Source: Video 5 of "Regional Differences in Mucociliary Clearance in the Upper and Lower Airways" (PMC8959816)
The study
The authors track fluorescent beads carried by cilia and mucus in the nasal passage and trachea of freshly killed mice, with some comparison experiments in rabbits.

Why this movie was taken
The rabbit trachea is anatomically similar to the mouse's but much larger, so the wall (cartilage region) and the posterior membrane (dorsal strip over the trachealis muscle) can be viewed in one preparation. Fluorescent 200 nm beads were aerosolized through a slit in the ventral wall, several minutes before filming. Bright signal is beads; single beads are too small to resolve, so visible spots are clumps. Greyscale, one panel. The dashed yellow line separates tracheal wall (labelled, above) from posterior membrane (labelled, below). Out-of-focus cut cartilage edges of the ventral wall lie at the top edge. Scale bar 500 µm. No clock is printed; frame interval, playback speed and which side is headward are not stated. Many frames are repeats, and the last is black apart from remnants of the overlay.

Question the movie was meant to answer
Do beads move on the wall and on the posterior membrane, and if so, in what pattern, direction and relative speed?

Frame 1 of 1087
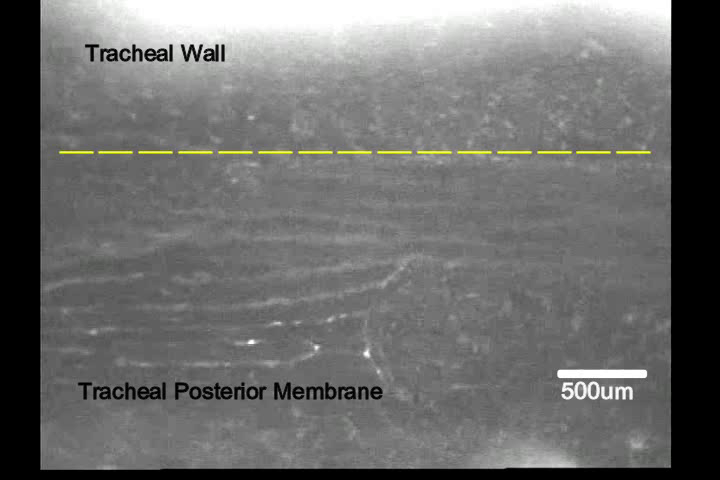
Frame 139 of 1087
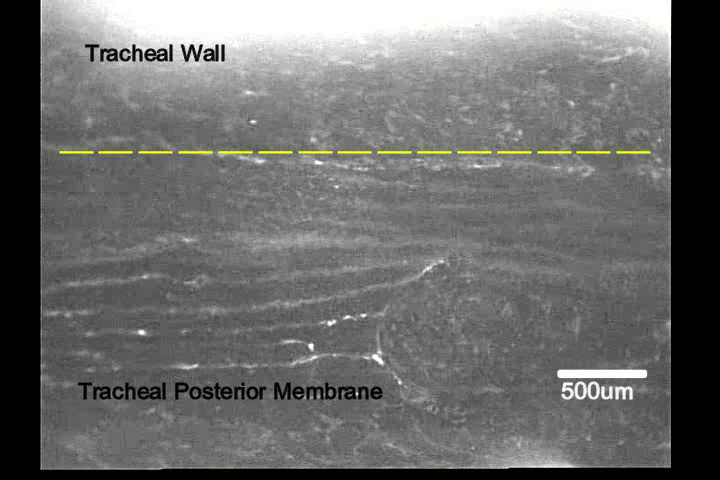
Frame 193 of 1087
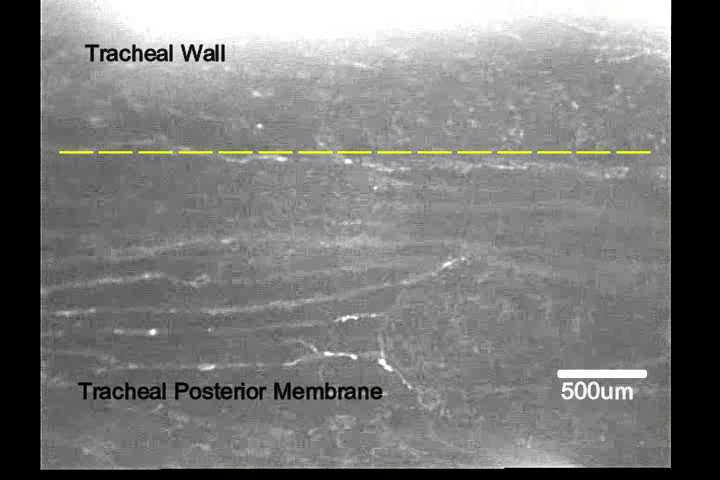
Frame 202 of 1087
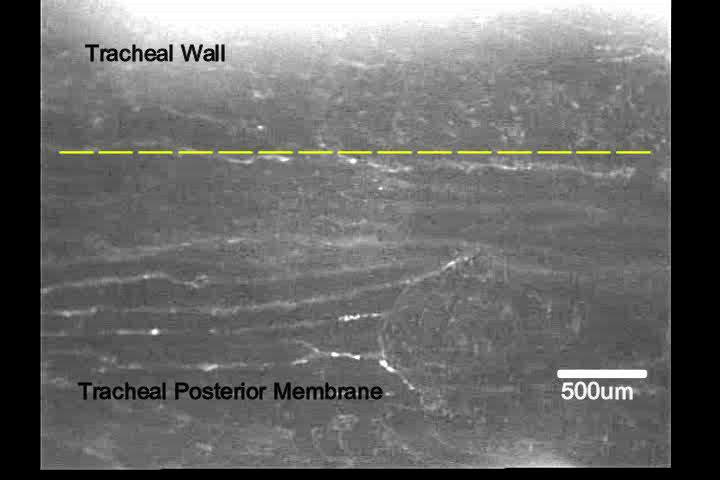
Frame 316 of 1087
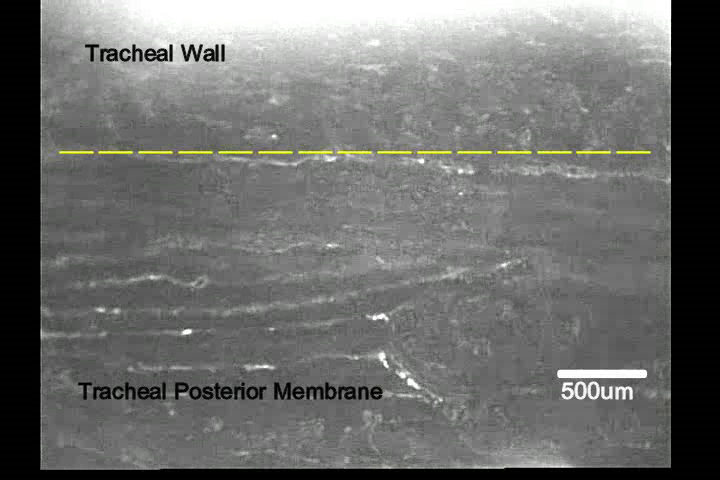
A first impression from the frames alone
A bead clump creeps obliquely off the wall, crosses the border and speeds up. Seen: one isolated clump starts on the wall, reaches the dividing line by about 583 and lies inside the membrane by 715. Its pace rises from under 1 to about 2.4 µm per frame. Other wall clumps also move along the axis with a component toward the membrane, and an oblique bead trail on the wall leads to the border at about 187-427. Inference: the wall is a slow tributary feeding a faster membrane stream. Because the same clump speeds up, a difference in clump size or brightness is a poor explanation. The gain could come from stronger or better-aligned cilia, thicker periciliary liquid, or capture by an already moving strand.

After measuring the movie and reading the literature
Slow wall mucus feeds fast dorsal stream
In one film of a rabbit windpipe, bead clumps drift slowly and slantwise off the wall, and the one clump that could be followed across sped up about three- to fourfold on the fast strip along the back; the paper already describes this wall-to-membrane flow and the speed difference.

What could not be tested comes first. The overlay hides the crossing, so I cannot say how many clumps speed up there: one linker gave 2 crossers, one of them measurable and gaining less than twofold (0.44 to 0.81), and another missed even the known clump. Ciliary beat is not resolved, so the cause is untested. This is one border in one animal.

Within that limit the reported clump is real. It sits almost still on the cartilage-backed wall for about 120 frames, creeps at 0.4-0.8 µm per frame with a sideways drift of about 0.4, reaches the dashed line near frame 580, and settles at 2.0-2.2 on the posterior membrane. The first reader's 2.4 was slightly high.

The surroundings show the same contrast. Axial speed is higher at 20 px (100 µm) past the wall row in 24 of 24 space-time cells, at least double in 20, median ratio 3.4. Streak slopes agree. Speed then climbs to nearly 5 in mid-membrane. On the wall, 280 of 307 tracks drift toward the membrane and 8 away; allowing for tissue drift, 266 and 13. So the first reader's refuting results do not occur. The clump moved to a faster place: wall speed near the line hardly changed with time and the nearby membrane slowed a little. A synthetic shift was recovered and shuffled frames were incoherent.

Some results go against a neat picture. The real edge departs from the drawn line. Sideways speed matches across it in only 10 of 24 cells, so I withdraw continuity as a finding; slowing on approach holds in 19 of 24. The lower frame shows no mirror-image inflow, so a one-handed spiral is not excluded. In the mouse open trachea wall beads do not travel, and Videos 3, 6 and 7 cannot test the crossing.

The source paper already says this. Beads travel from wall toward posterior membrane and are then carried headward in lines; the supplement describes it for this video; Supplementary Figure 4 plots about 2.2 against 6.7 mm/min. One mouse series shows no such difference, blamed on delay. What is left as new is the profile across the border and one clump's acceleration, a refinement. Work summarised elsewhere reports particles gathering on the opposite, ventral side, so direction may depend on species (inference).

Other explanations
1. Preparation drift: about 10% of the transverse motion and none of the axial step; under 3%.
2. Playback or temperature change with time: the wall stays slow and the near-border membrane slows while the clump accelerates; under 3%.
3. Clump size or brightness: the same clump changes speed; brightness correlates weakly with wall speed (rho 0.30), so it may contribute to spread, not to a step at a line. About 3%.
4. Release from a sticky spot: fits the first pause (frames 1-120), not the second gain at the line.
5. Foreshortening of a tilted wall: changes transverse, not axial, speed; wall angles are approximate.
6. One-handed helical flow rather than convergence: not excluded. The lower frame (y 390-454) shows vy near zero or slightly downward, with no mirror-image inflow; a far border is not identified.
7. Capture by a moving strand rather than stronger cilia: not excluded.

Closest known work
Nearest opened: PMC8959816 (source): same wall-to-membrane flow, same species, same threefold speed contrast; left as new are only the velocity profile and the single-clump acceleration.
PMC8827335 (opened by passages): rabbit among six species, ventral tracheal wall only; no border.
PMC5434541 (opened by passages): summarises work in which particles gather on the ventral surface, the opposite side.
Asmundsson and Kilburn 1970: not opened; known only as cited in the source.
PMC5596833, PMC8620232: search abstracts only; mucus bundles and threads in pig airways.

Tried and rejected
Counting border-crossing clumps failed: one linker found 2 crossers, of which one had usable speeds on both sides, 0.44 to 0.81, less than a doubling (right side, where the drawn line sits above the real edge); another found none, missing even the known clump. The first tracker locked onto the yellow line after about frame 640 and was replaced. Phase correlation failed for drift in moving or saturated regions; only the clear patch gave a steady value. A check tracks follow median subtraction, which removes fixed beads, so these were counted separately. One run failed on memory. Sideways-speed continuity across the border tested and not shown cell by cell.

